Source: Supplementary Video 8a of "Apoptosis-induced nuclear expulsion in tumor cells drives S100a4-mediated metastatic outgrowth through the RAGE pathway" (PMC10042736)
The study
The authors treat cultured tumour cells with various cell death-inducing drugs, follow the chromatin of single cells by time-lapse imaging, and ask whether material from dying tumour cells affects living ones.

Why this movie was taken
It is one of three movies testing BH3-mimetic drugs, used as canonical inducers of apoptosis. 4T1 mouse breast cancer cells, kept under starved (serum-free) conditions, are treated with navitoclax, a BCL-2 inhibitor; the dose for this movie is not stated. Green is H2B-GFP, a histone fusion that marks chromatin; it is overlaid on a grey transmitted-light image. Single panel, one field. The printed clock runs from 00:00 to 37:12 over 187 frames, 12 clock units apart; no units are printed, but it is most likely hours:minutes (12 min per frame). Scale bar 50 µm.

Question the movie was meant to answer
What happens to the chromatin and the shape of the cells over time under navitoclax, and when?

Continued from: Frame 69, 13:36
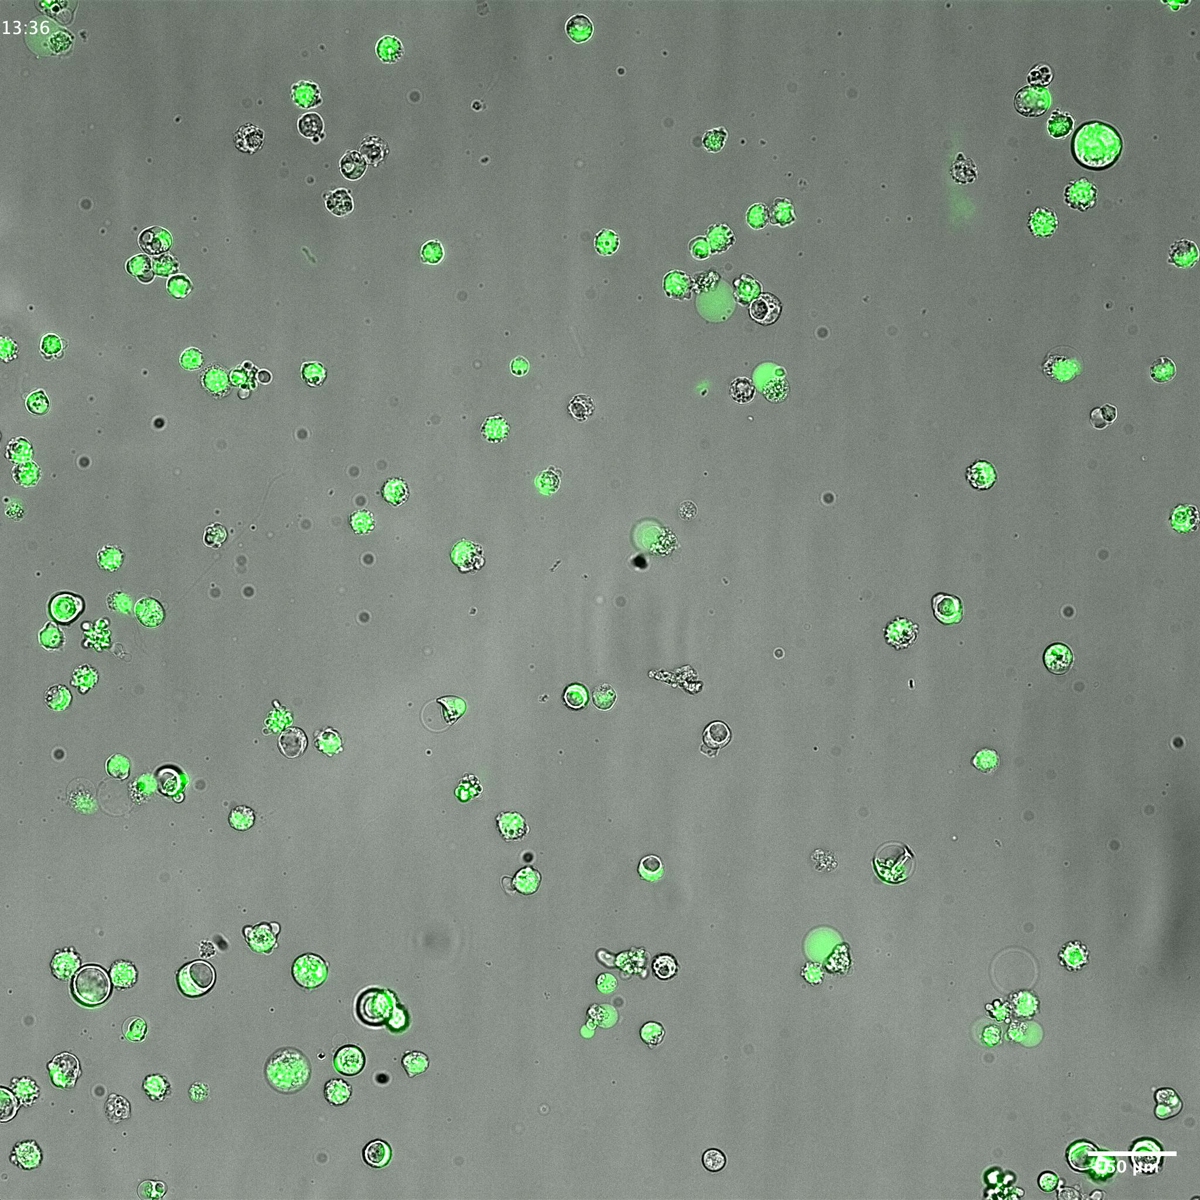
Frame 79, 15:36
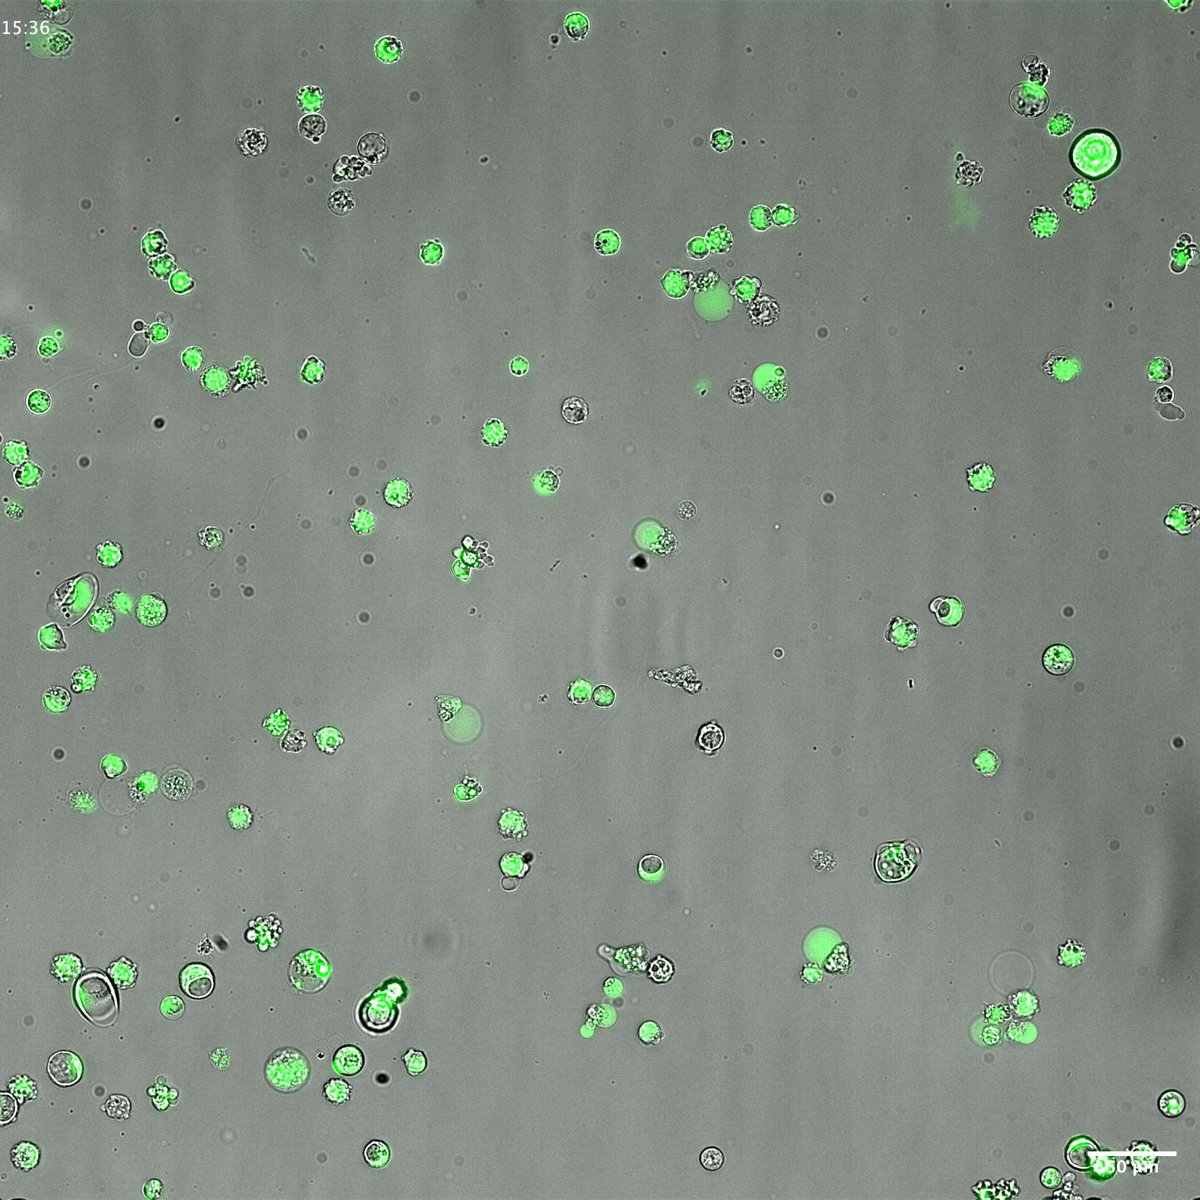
Two endings are now clearly distinct: H2B-GFP expelled into a balloon, and H2B-GFP lost from the whole cell. Near the centre of the lower-left quadrant, the buckled cell with a clear balloon keeps its bright chromatin until 13:48; at 14:00 filled balloons have appeared, partly in a new place, and by 14:12 one large, evenly filled balloon hangs from a dimmed remnant. Release is fast, and the label is then held behind a boundary. A smooth cell beside the lower-left remnants instead turns pale and speckled between 15:00 and 15:12, favouring abrupt rupture; an upper-right cell also loses most of its signal.

Apoptosis still comes cell by cell: a lobed lower-left cell contracts around bright chromatin at 14:00 and is a grape-like cluster by 14:12.

Apparent break-up can be followed by rounding. The star-shaped cluster at left has drawn into one compact body whose chromatin is speckled by 15:36, and the right-side thin-walled cell has contracted into a foamy, multicompartment one. Earlier clusters have rounded shortly before expelling chromatin, so neither change indicates recovery. Meanwhile, another left-side cell stretches into a thin-walled sac by 15:36.

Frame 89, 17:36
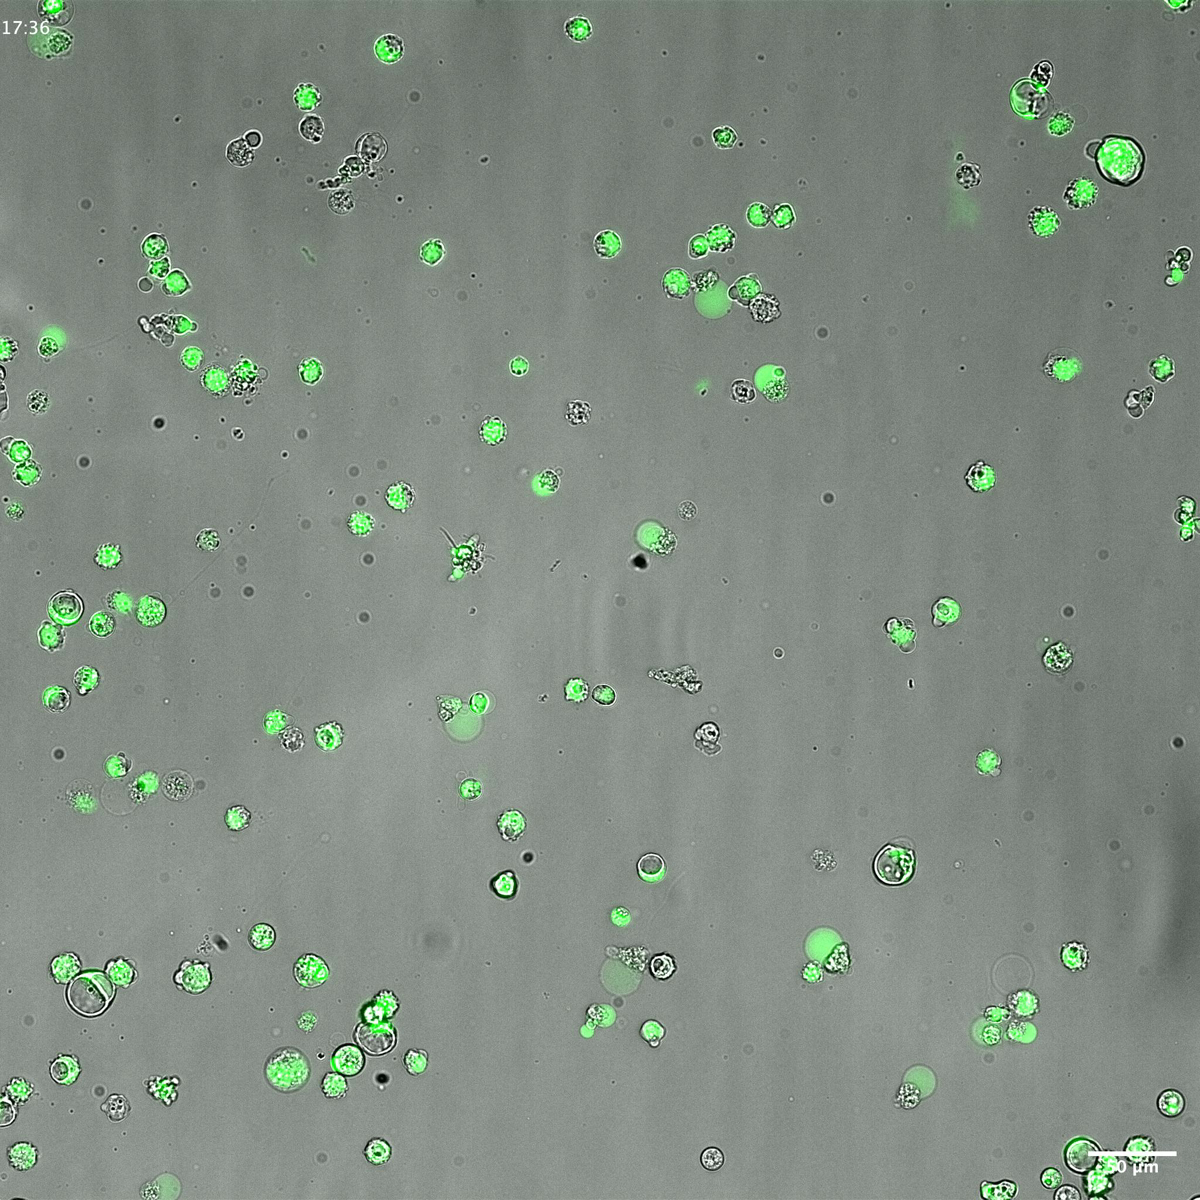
Grape-like clusters are rounding up, and one case shows that this does not rescue them. The once-multilobed right-side cell has been a smooth sphere with mottled chromatin since about 10:48. It keeps that form until 16:48, but at 17:00 its outline roughens, a faint H2B-GFP halo stands beside it, and by 17:36 halo and body have both lost most of their signal. Its contents probably escaped into the medium, about ten hours after it first broke into lobes. The lower-left cluster that beaded at 14:12 follows the same path so far: lobed at 16:36, compact by about 17:00, and round with broad H2B-GFP at 17:36. Its lobes were connected and were drawn in, but it may be at the same late stage. The left-side thin-walled sac has rounded around one vacuole, its chromatin a crescent.

Elsewhere the label is held. The clear protrusion on a lower-centre remnant gives way by about 16:00 to a faintly H2B-GFP-filled balloon, which persists. A bright cell at the bottom edge has become a pale remnant beside another. The new lower-right balloon drifted in already filled, so it is no new event.

The outsized upper-right cell, smooth at 16:00, then bulges at changing sites while its H2B-GFP stays broad, suggesting a still-contractile cortex. An upper-left cell strings out into beads, with chromatin mainly at one end.

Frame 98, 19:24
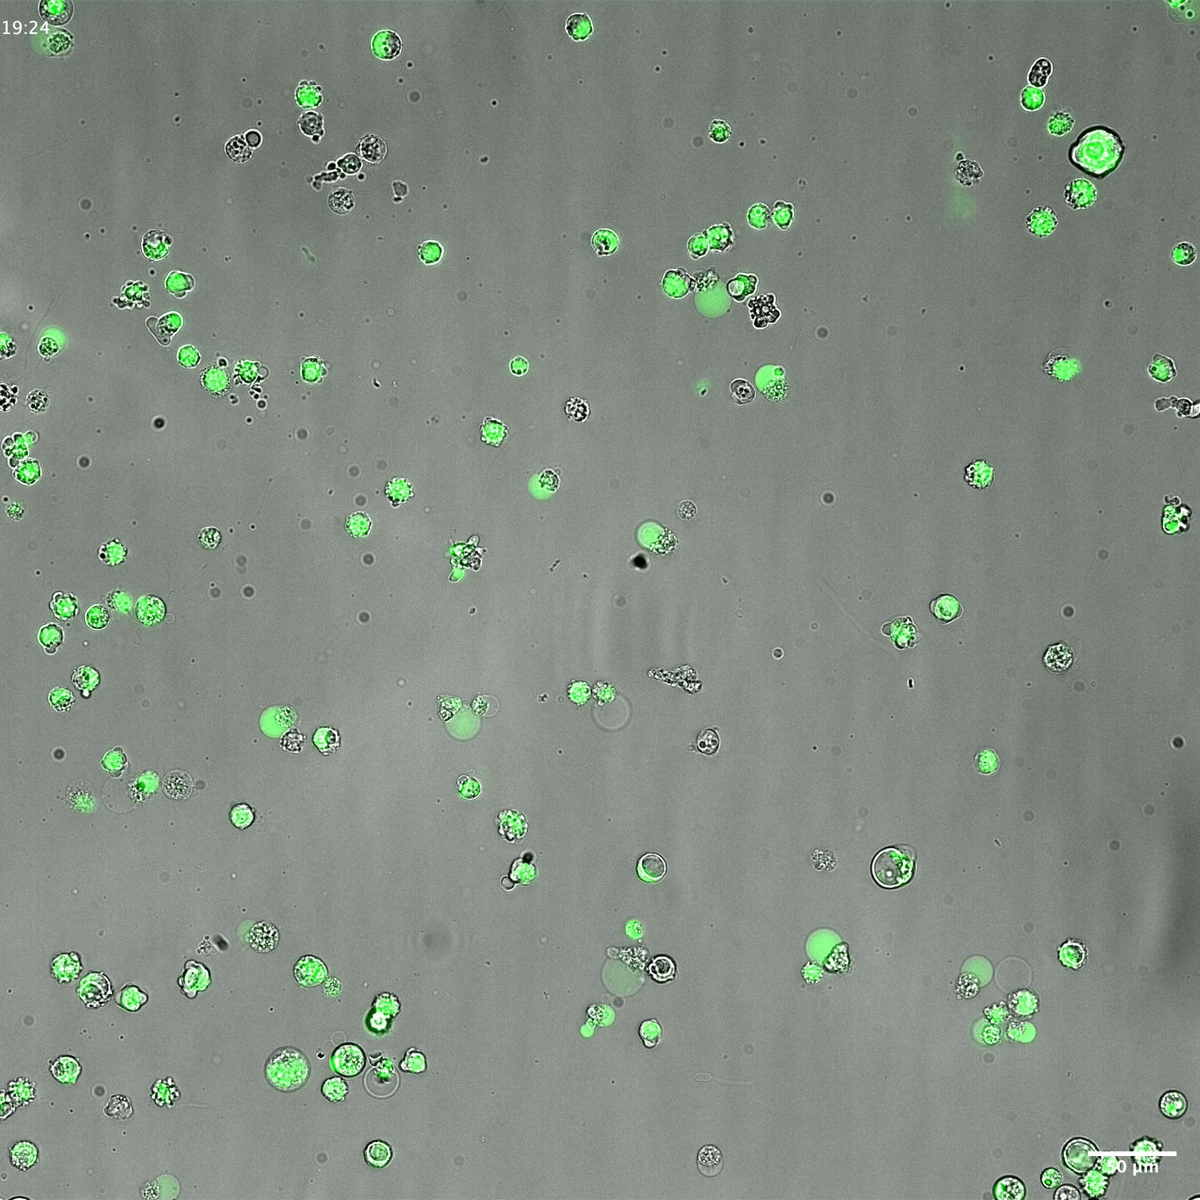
Two rounded-up clusters now expel their chromatin, which settles what rounding meant in them. The lower-left cell that beaded at 14:12 and was smooth by 17:24 is unchanged at 18:36; at 18:48 a pale, evenly filled H2B-GFP balloon stands beside a dim, grainy body, and the balloon is already fading by 19:24, so its boundary leaks. One of the left-of-centre pair, beaded from about 11:48 and round by 17:24, shows a faint balloon at 18:36 and a bright one at 18:48. In both, shape recovers hours after break-up but chromatin is then lost within a frame or two: the smooth sphere was probably a dying cell whose cortex had stopped contracting.

Large vacuoles are also being lost, with different ends. In the upper-right pair, the labelled cell goes from a chromatin crescent around one vacuole at 18:12 to a much smaller, compact body by 18:24. Two vacuolated left-side cells become knobbly by 19:24. In the lower-left cluster, a vacuolated cell instead becomes a thin, empty balloon with a dark remnant, suggesting failure.

Lobes again retract in a labelled chain at the right edge and in the upper-left strung-out cell, without proving survival. A central pair member swells an empty balloon and keeps its compact chromatin, so histone entry is not automatic and may need nuclear envelope failure too.

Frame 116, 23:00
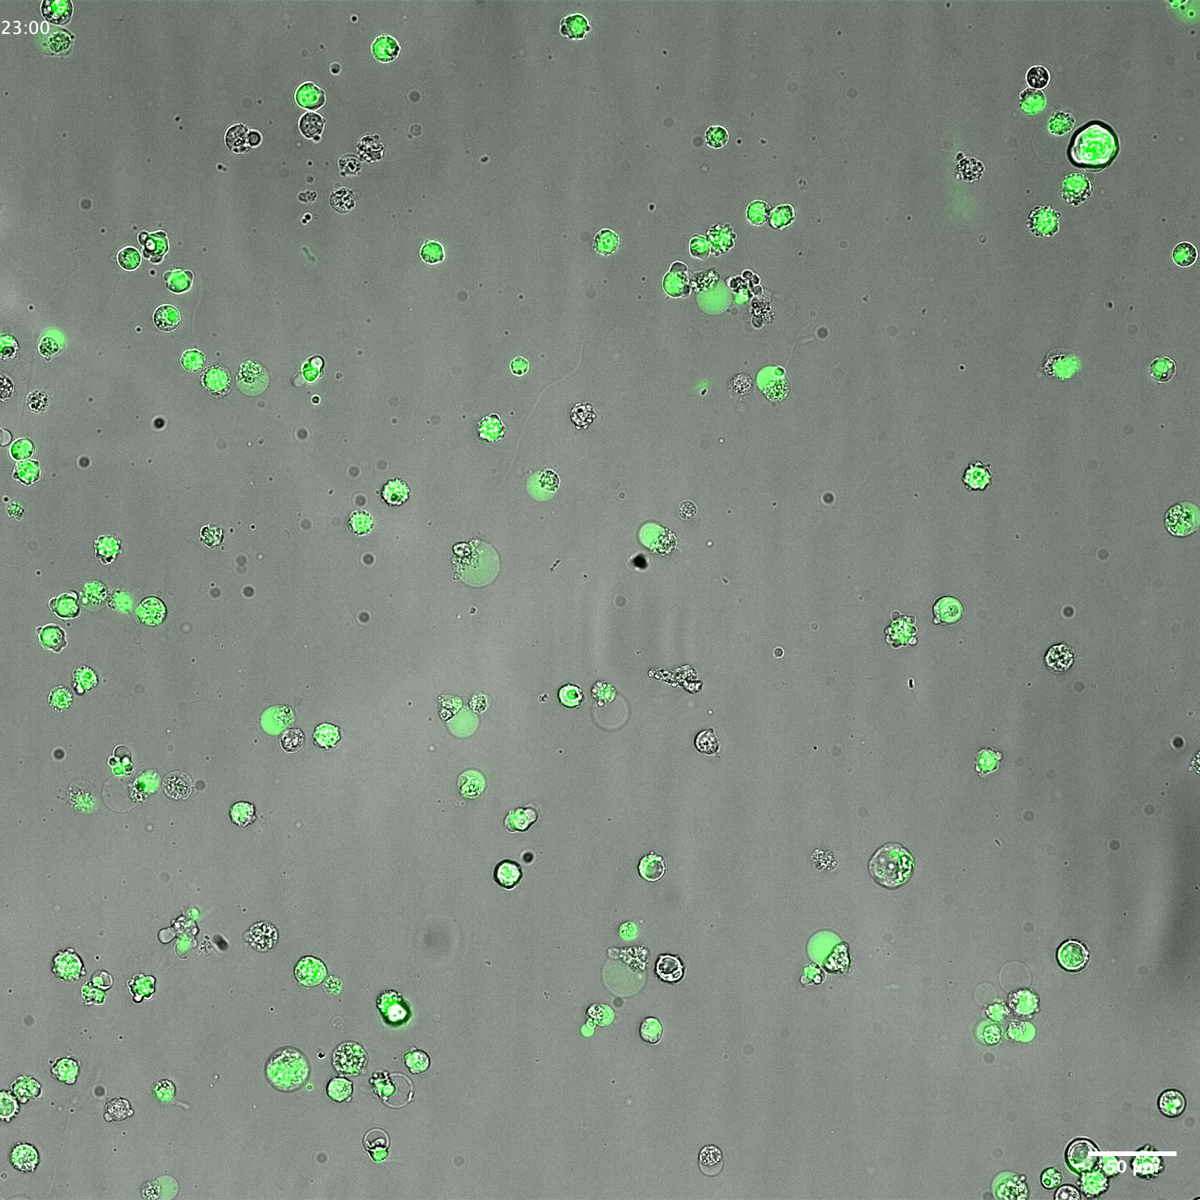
Chromatin release continues, and not every balloon holds it. The lower-left balloon expelled at 18:48 has almost faded by 20:00 and is undetectable by 21:12, leaving a grainy body with little H2B-GFP, so expelled material can reach the medium. The ragged left-of-centre cell keeps bright chromatin at 19:48, shows faint balloons at 20:00 and, by 20:12, carries a broad one evenly filled with H2B-GFP, which then enlarges slightly and persists. A cell below it, beaded around 13:00 and round by about 16:36, develops a diffuse H2B-GFP halo from 21:12: the same end, reached more gradually.

Prolonged contraction can end in break-up. A lower-left vacuolated cell opens into thin-walled lobes by 20:36, beads, draws together by 21:48, then stretches, and at 23:00 is a group of clear balloons with scattered, dim H2B-GFP. In the central cluster, the unlabelled lobed cell becomes a pale, grainy remnant without having visibly rounded.

Vacuolated cells also fail: the large right-side one loses its sharp rim, and a lower-left one turns grainy between 22:24 and 23:00, probably through lost membrane integrity.

One H2B-GFP-filled balloon leaves the lower-right cluster, apparently by drifting, not bursting. The outsized cell keeps broad chromatin, and another lobed cell rounds again, so the response remains asynchronous.

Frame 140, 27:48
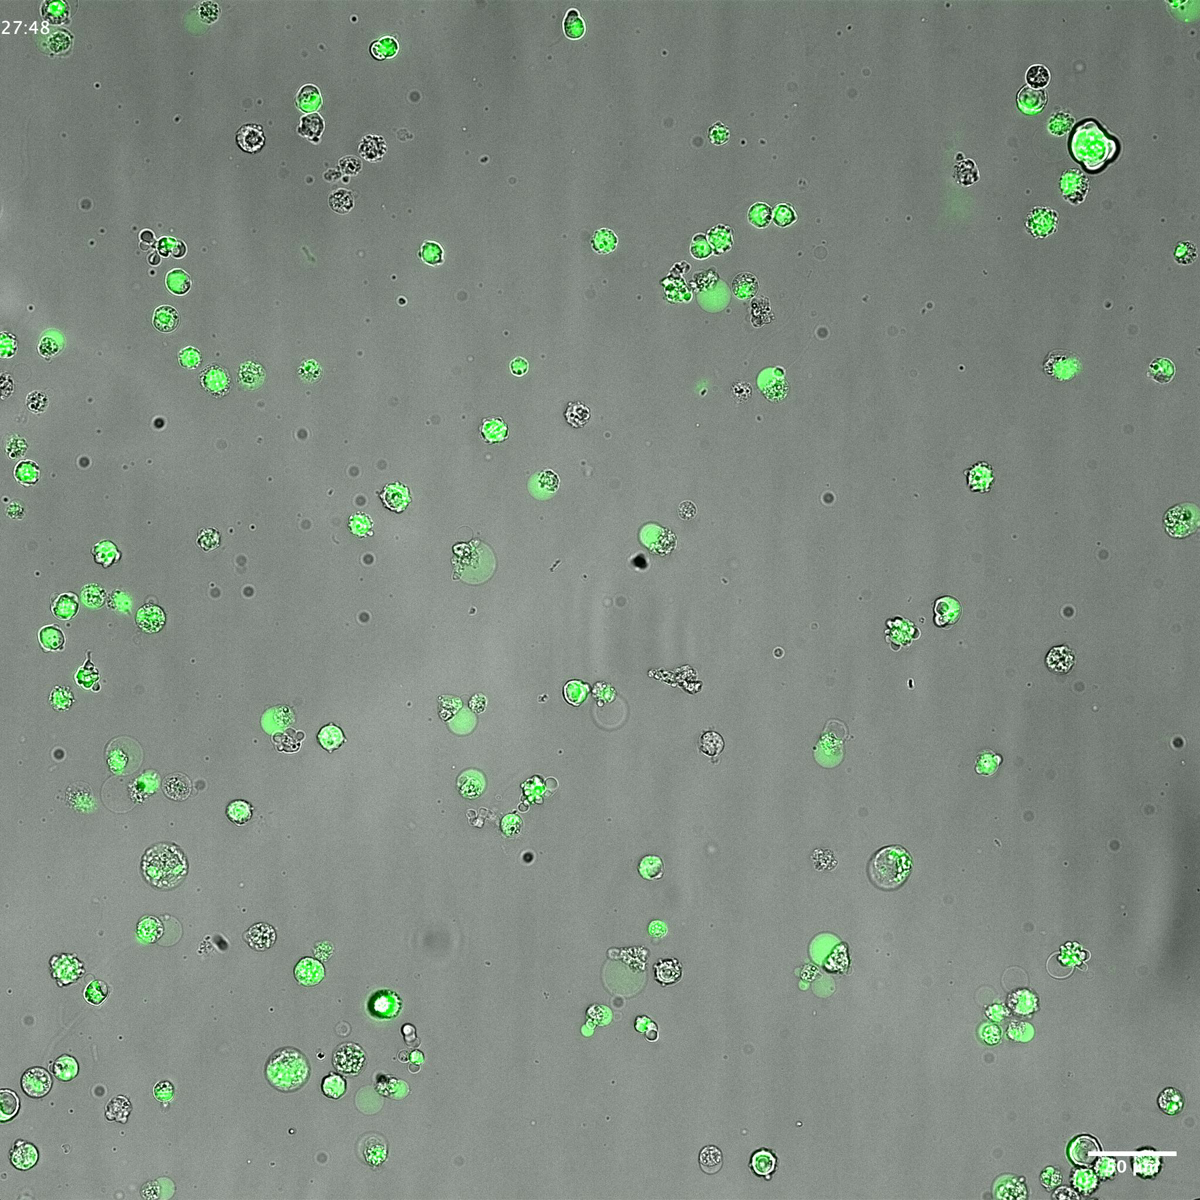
Chromatin release now gathers pace, again mostly in cells that had lobed first. In the upper-left group a cell still beaded at 22:36 is a smooth sphere by 23:24, and by 24:12 is a grainy remnant beside an H2B-GFP-filled balloon. A lower-left lobed cell rounds by 24:00 and has filled balloons by 24:24. At left, a clear bleb shrinks at 24:48 and by 25:00 a larger, faintly labelled balloon has swollen in its place, while much chromatin stays bright in the body; release can be partial. Beside a lower-left remnant the clear balloon is lost at 23:12 and a filled one stands elsewhere by 23:24.

Some cells lose only cytoplasm. In the lower-centre pair, the lobed cell casts off a chain of clear, H2B-GFP-negative beads by 25:24, while its chromatin stays in a body that is round again by 27:00. Its neighbour lobes at 24:36, is grape-like by 25:24 and stays ragged with bright chromatin. Near the bottom, a smooth cell splits into beads around 26:12 to 27:48, and a right-side cell has lobed beside an empty balloon.

By position, the lower-left cell that was clear balloons at 23:00 is round and vacuolated by 23:48, blisters at 27:00 and is swollen, pale and grainy by 27:48, probably lysed. The outsized cell bulges again with broad chromatin.

